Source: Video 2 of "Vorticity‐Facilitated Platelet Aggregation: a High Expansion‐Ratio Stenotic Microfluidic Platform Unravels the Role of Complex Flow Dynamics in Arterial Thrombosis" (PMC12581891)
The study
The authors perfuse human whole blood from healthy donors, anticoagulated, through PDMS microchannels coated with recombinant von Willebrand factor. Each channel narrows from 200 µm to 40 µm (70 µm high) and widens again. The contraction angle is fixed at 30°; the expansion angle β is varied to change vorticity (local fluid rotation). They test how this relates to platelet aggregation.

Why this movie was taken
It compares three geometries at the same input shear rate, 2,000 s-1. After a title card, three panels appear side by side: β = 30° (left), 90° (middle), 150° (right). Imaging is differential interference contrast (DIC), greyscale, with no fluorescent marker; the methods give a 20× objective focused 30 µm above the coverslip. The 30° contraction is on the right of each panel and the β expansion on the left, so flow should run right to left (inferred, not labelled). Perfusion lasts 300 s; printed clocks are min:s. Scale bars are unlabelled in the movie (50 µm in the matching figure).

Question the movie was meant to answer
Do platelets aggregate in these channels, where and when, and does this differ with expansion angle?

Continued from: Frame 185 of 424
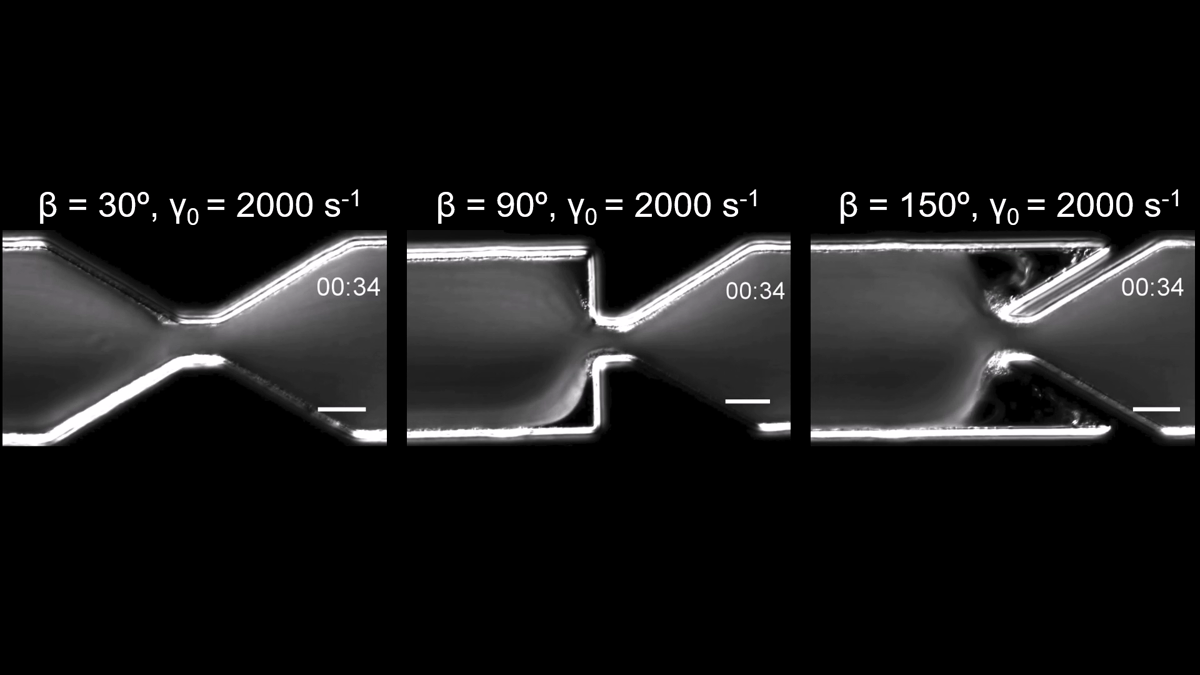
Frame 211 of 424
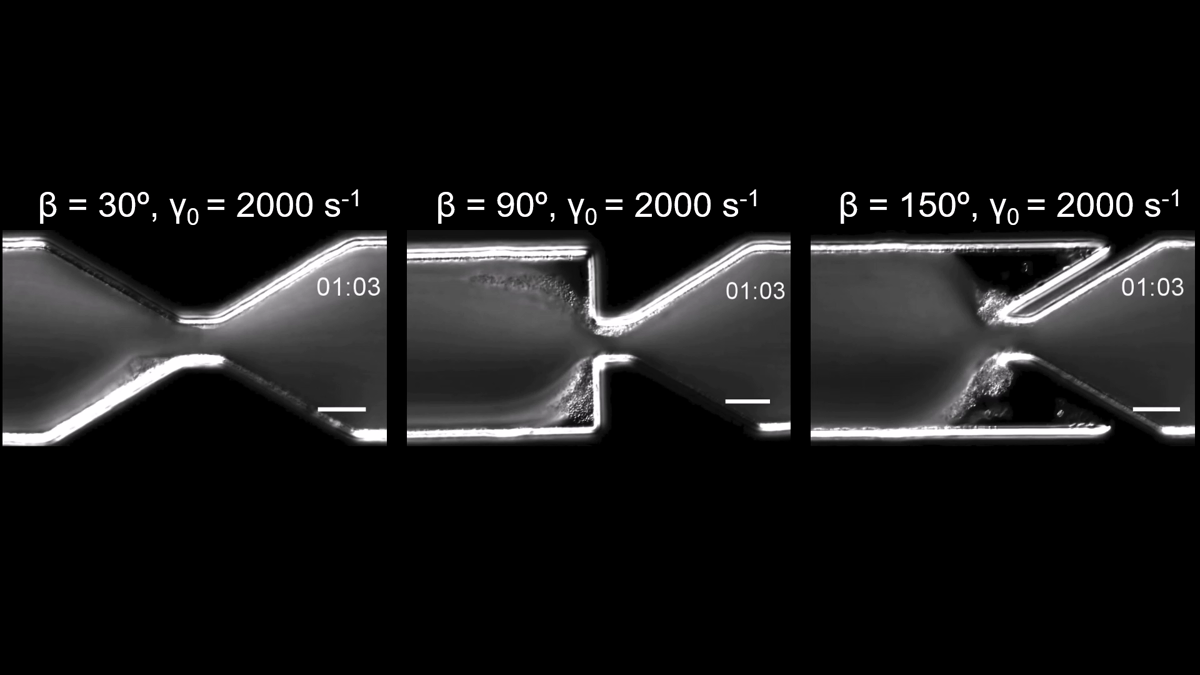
Platelets are now probably aggregating at all three outlets, most extensively where flow separates. At β = 150°, one lip deposit becomes a rounded granular mass by 49–53 s, then sends a strand along the jet–eddy boundary almost to the outer wall by 63 s; the opposite deposit thickens more modestly. This time the extension grows over successive moments, unlike the tip lost at 25 s. Released ADP and thromboxane could be recruiting platelets, with VWF and αIIbβ3 linking them into a strand that holds in the flow. Fewer cells swirl in the pockets, perhaps because the aggregates now obstruct exchange with the stream.

At 90°, a deposit spreads over one step lip from 36 s. At 43 s granular material abruptly rings the mouth of the jet, and by 45 s, on the opposite side, it has become a tethered band trailing about 130 µm into the outlet; a mass fills the first corner by 53 s. Such a jump within two seconds is too fast for platelets joining singly, so a preformed clump probably arrived or rearranged, though its origin is not visible.

At 30°, small granular deposits keep appearing on both expansion walls, one lost at 42 s and another forming a bump just past the throat by 63 s. Gentle expansion allows aggregation but retains little.

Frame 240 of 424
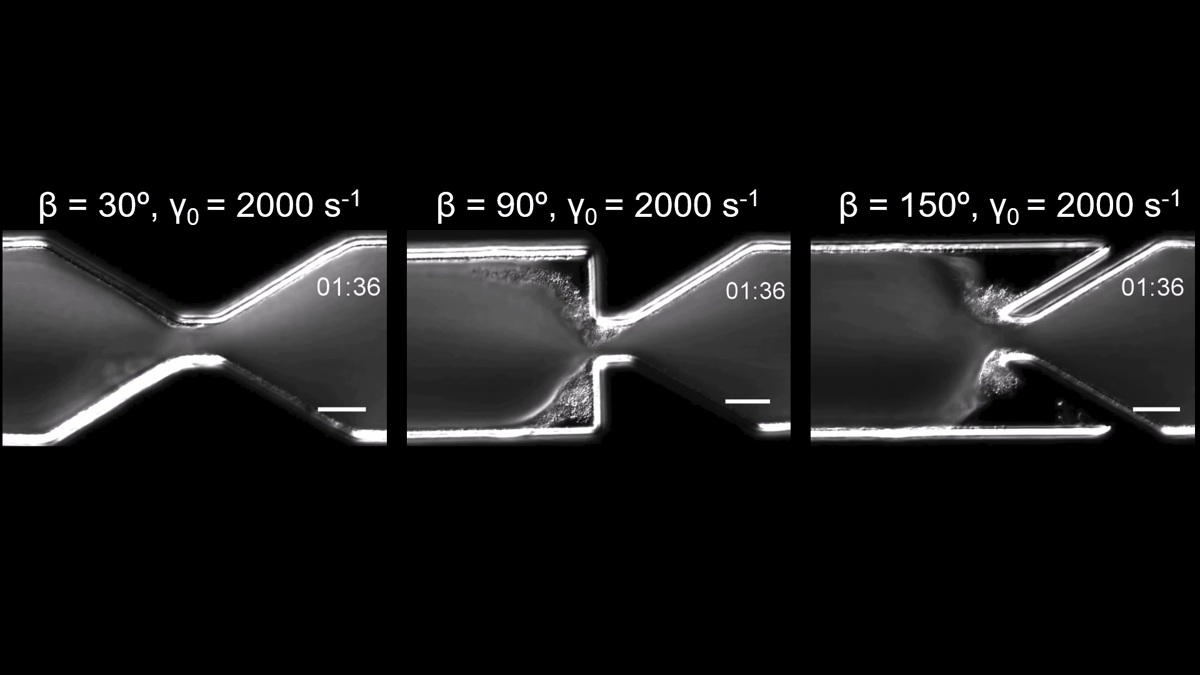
At β = 150°, platelets probably remain firmly bound in the lip aggregates but not in the outer extension. The granular strand reaches the outer wall and lasts to 69 s, then is gone at 70 s, leaving the rounded base and moving wisps. The jet probably broke weak platelet–platelet contacts, though no fragment is seen leaving; my earlier view that the strand held in the flow was premature. Swirling streaks then reappear beside the base, so its loss may have reopened exchange with the stream. The opposite aggregate broadens and stays larger through 96 s, probably by continued platelet recruitment.

At 90°, both corner deposits persist. One thickens between throat and outer wall, its band still trailing into the outlet, and granules also line the throat wall beside it; the other becomes a wedge with a smooth, sharp stream-facing edge, perhaps as flow trims loose platelets and contraction compacts the rest. Sheltered corners may favour retention.

At 30°, the bump loosens and lifts away within seconds of 63 s. A distinct granular clump then sits on the same wall from 79 s to about 92 s before it too blurs into wisps. Platelets attach repeatedly there, but each deposit is held only briefly.

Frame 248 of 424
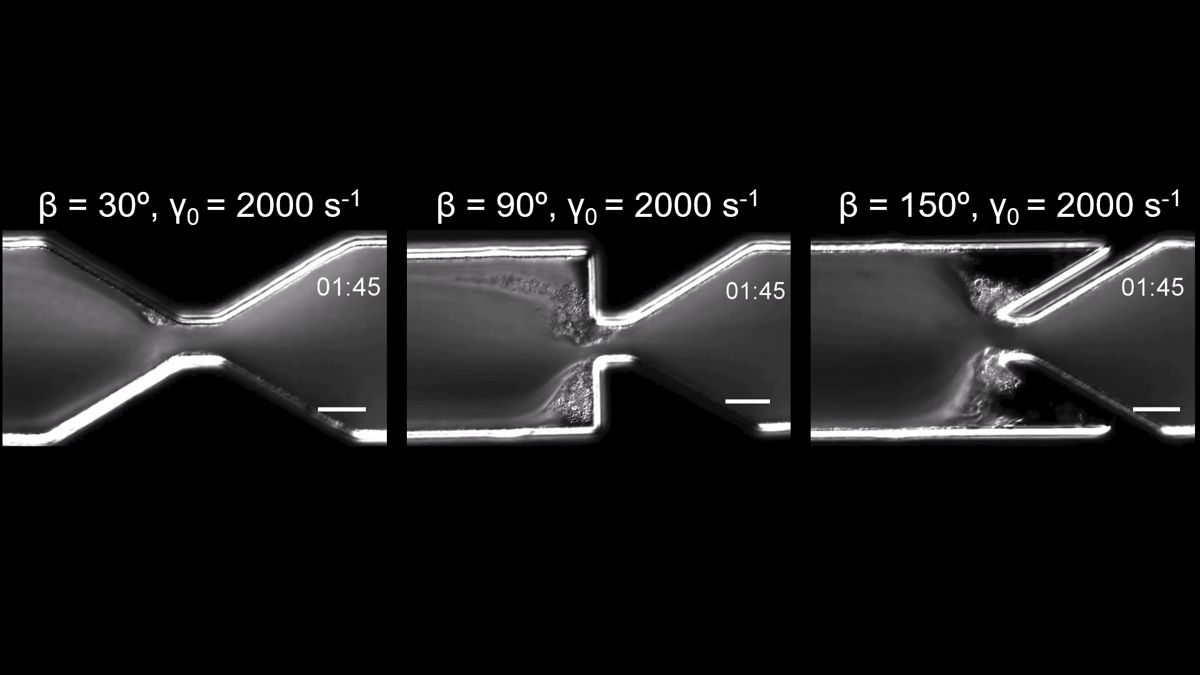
At β = 150°, platelets in the lip aggregates stay anchored while the fluid behind them is alternately exchanged and sealed off. One aggregate keeps its granular base as blood cells swirl past it into the pocket at 1:39. By 1:41–1:44 a smooth, sharp boundary runs from its edge to the outer wall and the pocket is nearly empty, then swirling resumes at 1:45. The aggregates probably narrow the entrance without closing it, so my idea that they obstruct exchange holds only intermittently. The opposite aggregate stays dense and lobed as wisps beyond it come and go, without clear net growth.

At 90°, one deposit abruptly reorganises at 1:45: its outer tail now trails into the outlet, away from the wall, while the mass by the step stays. Flow probably peeled back weakly attached platelets, though a focus change could contribute.

At 30°, a small granular bump appears just past the throat at 1:41 and enlarges slightly by 1:45, suggesting renewed platelet adhesion; earlier losses make its stability uncertain.

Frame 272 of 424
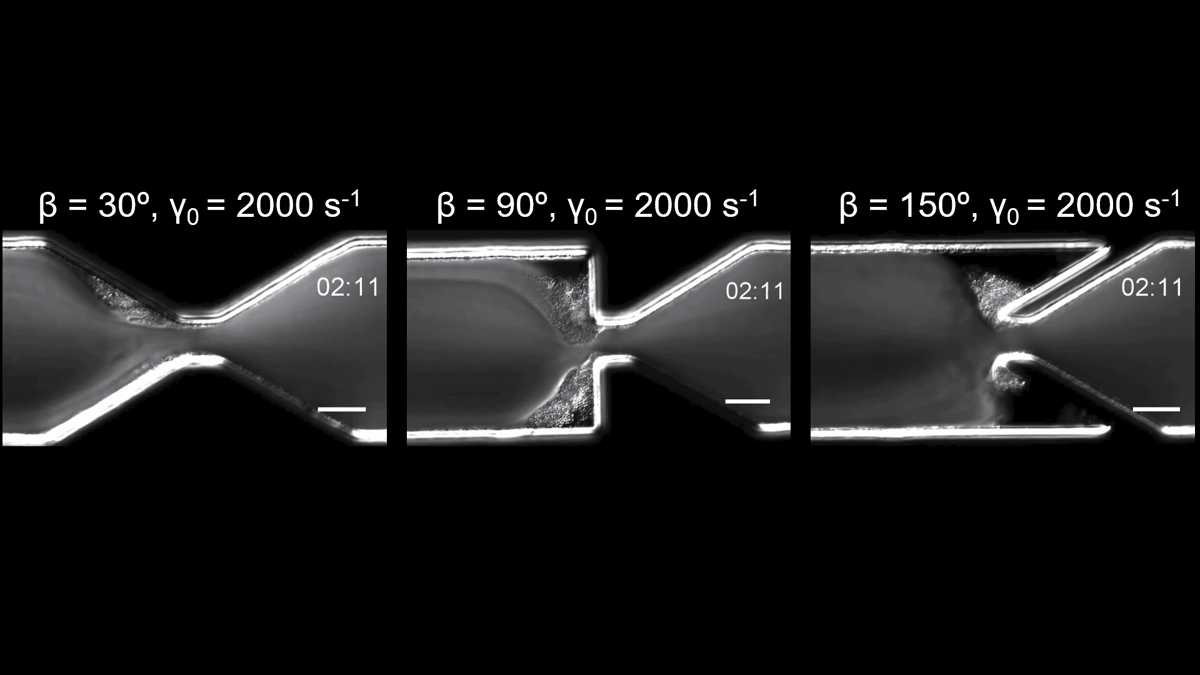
At β = 150°, platelets in one lip aggregate hold together until the mass fails close to its base. It extends almost to the outer wall by 1:57–2:04. At 2:05 its stream-facing side blurs into the outlet, the rest is displaced into the pocket among swirls, and by 2:11 only a small remnant is left under the lip. A larger mass catches more drag, so its anchorage probably gave way in steps. This corrects my view that the lip aggregates were firmly bound. The opposite aggregate stays, becoming a denser, finer-grained wedge with a smooth stream-facing edge, consistent with platelet compaction.

At 90°, the trailing tail is almost gone by 1:46, leaving a compact mass on the step. Both corner masses remain, probably because the step shelters and supports them.

At 30°, the new bump grows to 1:49 and loosens from the wall by 1:55. A thin granular layer replaces it until 2:06; then, within about a second, a wedge roughly 100 µm long and 2,000 µm² in projection fills that wall. Recruitment of single platelets is unlikely to be so fast, so a preformed clump probably lodged on the adherent layer. Gentle expansion can therefore hold a large aggregate, at least for seconds.

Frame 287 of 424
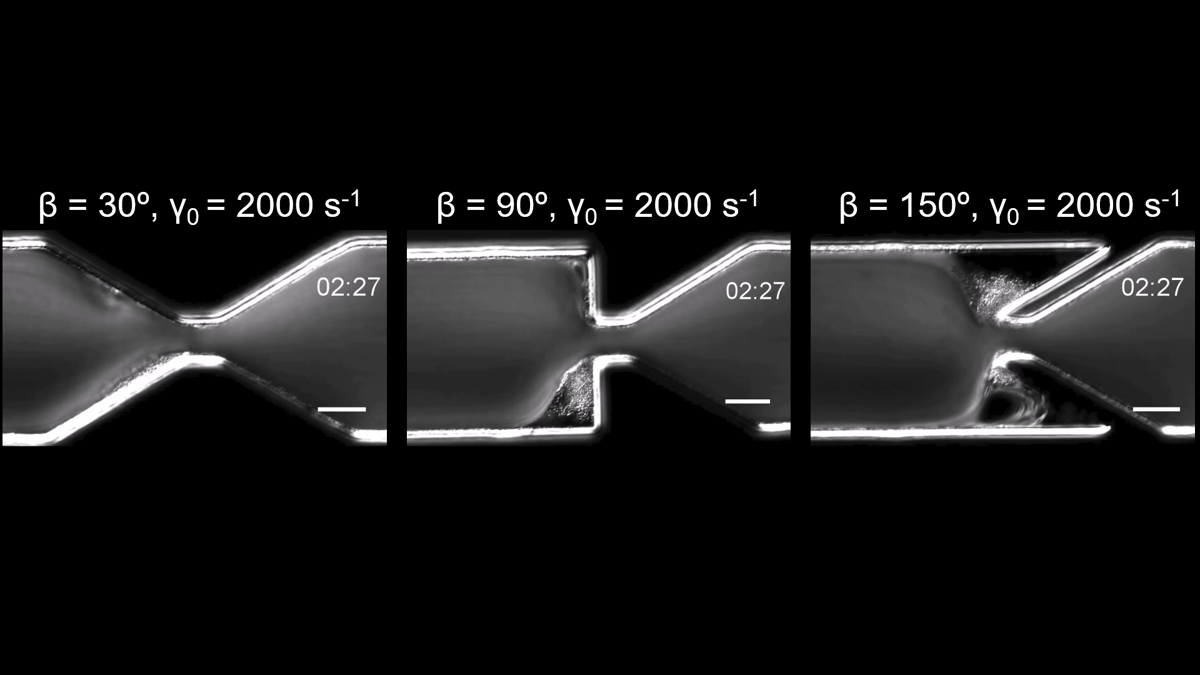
Platelets at all three outlets are now showing how easily an aggregate can fail once it protrudes into the stream. At β = 90°, one corner mass persists and looks broad and rounded at 2:25. At 2:26 its granules smear into streaks, as if the whole mass were sliding, and at 2:27 only a thin granular layer lines the step. Drag probably overcame its wall anchorage all at once. This corrects my view that the step secured both masses; the opposite wedge does stay, dense and smooth-edged.

At 30°, the wedge is intact until 2:17 and gone at 2:18, also leaving a thin layer. A granular layer on the opposite expansion wall outlasts it, and a small bump later forms on the cleared wall. Platelets aggregate there but bulky masses are poorly retained.

At 150°, the remnant under one lip fills out slightly, and loose material gathers on its jet side by 2:18. At 2:19 that material is gone and cells are already swirling in the pocket, forming rings around a cell-poor core. This fits the idea that aggregates gate exchange with the eddy. The opposite aggregate holds and gains a speckled stream-facing band from 2:25, perhaps newly caught platelets.

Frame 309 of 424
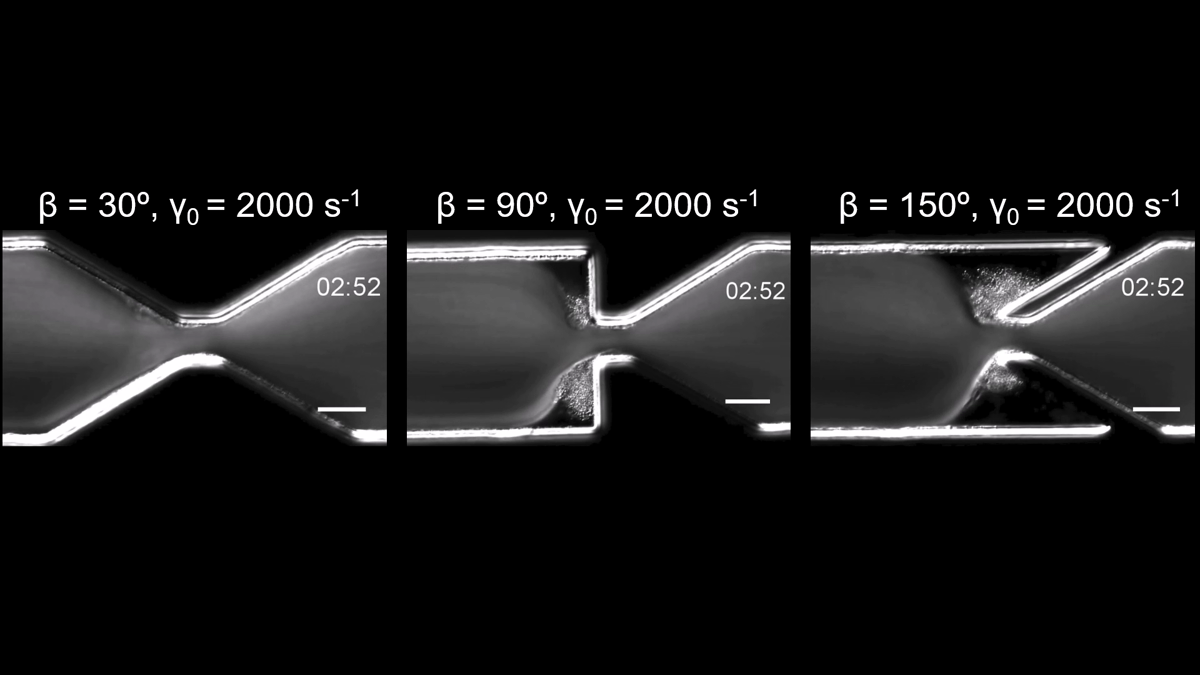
At β = 150°, the eddy behind the smaller lip aggregate loses its blood cells while the platelets beside it stay put. Rings still turn there at 2:32, only scattered cells remain at 2:35, and from 2:40 to 2:52 the pocket is nearly empty behind a smooth boundary running to the outer wall. The aggregate gains little bulk as this happens, so its size alone cannot gate exchange, as I had suggested. A thin beaded strand along the boundary from 2:44 may be platelets helping to seal it, or the flow may simply have settled. Blood briefly disturbs the opposite aggregate's edge at 2:32, but its granular body holds and is smooth-edged again by 2:40.

At 90°, platelets probably recolonise the step that lost its mass: granules thicken from 2:31 and form a small clump near the throat by 2:52. The opposite wedge visibly sheds: its outer end stretches toward the outlet, a granular piece lies separated along the outer wall at 2:49, and it is gone by 2:51. Here loose platelets are seen leaving as a clump while the main wedge stays.

At 30°, the bump lasts until about 2:45. A granular mound on the opposite wall appears at 2:48 and is gone by 2:52, again showing poor retention.

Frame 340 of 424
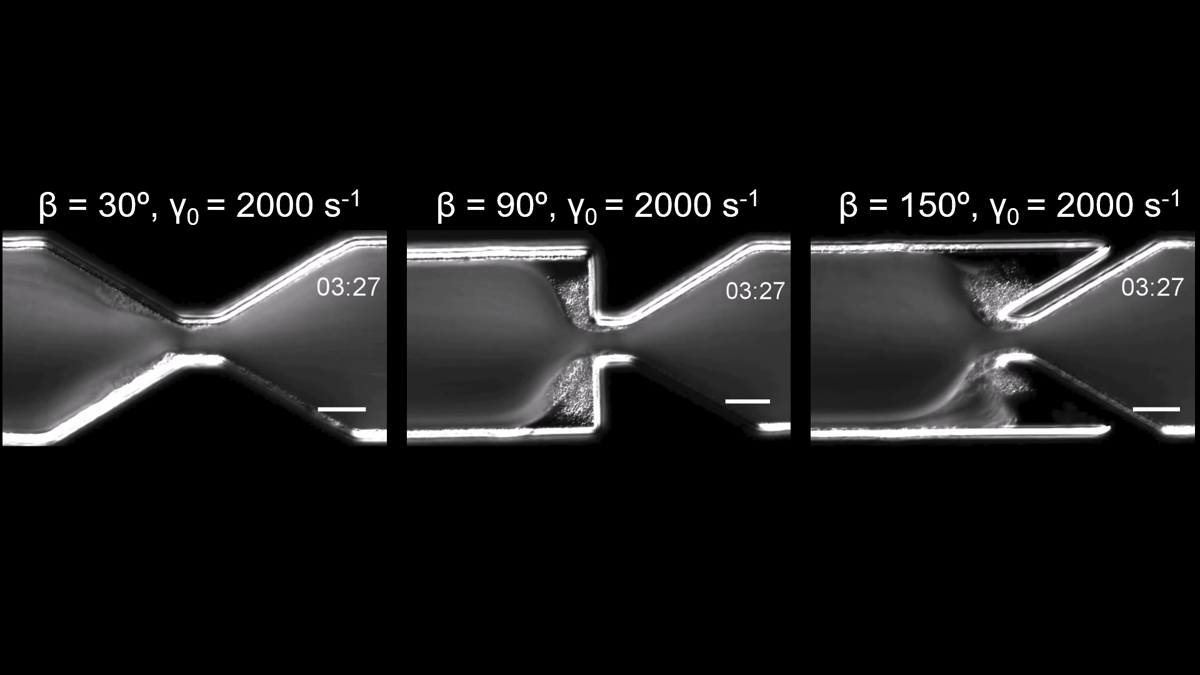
At β = 90°, platelets are rebuilding the aggregate lost by 2:27. The small clump by the throat persists from 3:03 and by 3:27 fills much of the corner. Adherent platelets left on the step probably seeded this regrowth by capturing others, which would make detachment only a temporary setback. The opposite wedge becomes ragged at 3:21 but is broad again by 3:27.

At β = 150°, the smaller lip aggregate gains coarse, lumpy material on its jet side from 2:58, reaching toward the outer wall by 3:10. That extension thins from 3:15 and has a smooth edge by 3:18, while the finer-grained base stays, so newer platelets are again probably the weakly held ones. Blood swirls into the pocket at times as the extension grows, is absent at 3:18–3:24, then returns at 3:27. This further weakens my gating idea. Blood also reaches the opposite aggregate's outer margin from 3:10, but its body holds.

At 30°, platelets build a granular bump on one wall from 3:02 that is lost at 3:16, and a mound on the opposite wall that loosens at 3:18. A wedge flashes onto the first wall at 3:27 and has left a second later. The site keeps capturing platelets, or passing clumps, without keeping them.

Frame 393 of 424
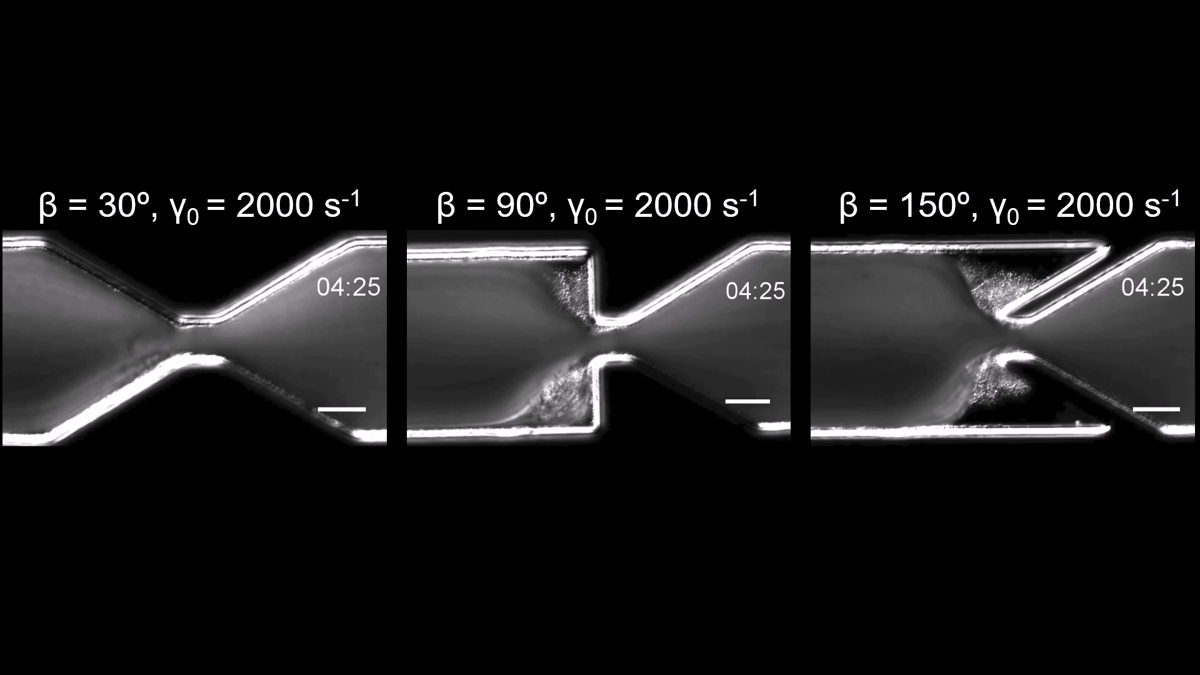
At β = 150°, platelets on both lips are repeatedly gaining and losing an outer layer over a retained base. The smaller aggregate is intact at 3:45. At 3:46 its jet-facing part peels off as blood floods the pocket; the granular piece hangs in the stream by a thin tether, is drawn about 40 µm beyond the lip by 3:51, and is gone at 3:52. This is detachment seen in progress, with drag stretching platelet contacts before they yield. A granular wedge toward the outer wall replaces it by 4:05, lifts and churns at 4:12–4:17, then is compact again within about a second. Older platelets near the lip are probably better secured by αIIbβ3. The opposite aggregate also fails: a stream-facing portion separates across a gap at 3:56, and its edge is notched at 4:15 before filling again. I was therefore wrong to call that whole mass firmly cohesive.

Blood enters the smaller aggregate's pocket when its margin tears and is largely absent behind the intact wedge at 4:05, so integrity may matter more than size.

At 90°, both corner masses persist despite ragged moments, so the regrown one has now lasted about a minute. At 30°, thin granular layers come and go on both walls, leaving only wisps near the throat.

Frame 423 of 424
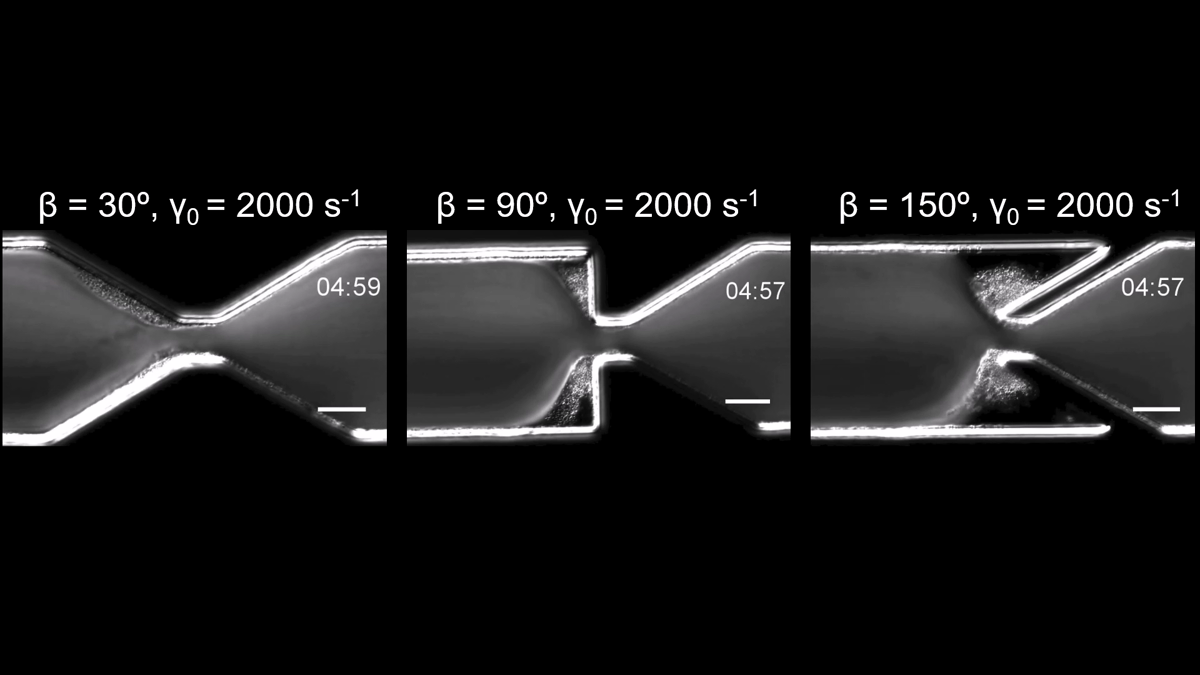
Platelets finish perfusion with sizeable aggregates behind both abrupt expansions, though still remodelling. At β = 90°, one corner mass is broad and sharply granular at 4:26, with a dark gap opening between it and the step; by 4:30 its outer part has gone, leaving a narrow wedge. Because the broad mass was finely textured, real platelets were probably shed rather than moving blood lost. Bright beads then trail from its edge toward the outer wall until 4:39, before a smooth flow boundary forms. The opposite mass holds until 4:55 but is clearly reduced by 4:57, so retention remains incomplete.

At 150°, both lip aggregates persist with fluctuating margins. Blood swirls into one pocket at 4:32–4:38, then both pockets stay nearly clear.

At 30°, a granular bump builds from 4:30 and is gone by 4:38. A layer then grows steadily on the opposite expansion wall to 4:59, reaching about 2,000 µm² in projection, as large as the earlier wedge. Platelets can therefore still accumulate there late, but the movie ends before retention can be judged.

Overall, separated flow favours better-retained aggregates, consistent with the title, but it does not give them a clear head start. One channel per angle cannot separate vorticity from sheltering or longer residence.

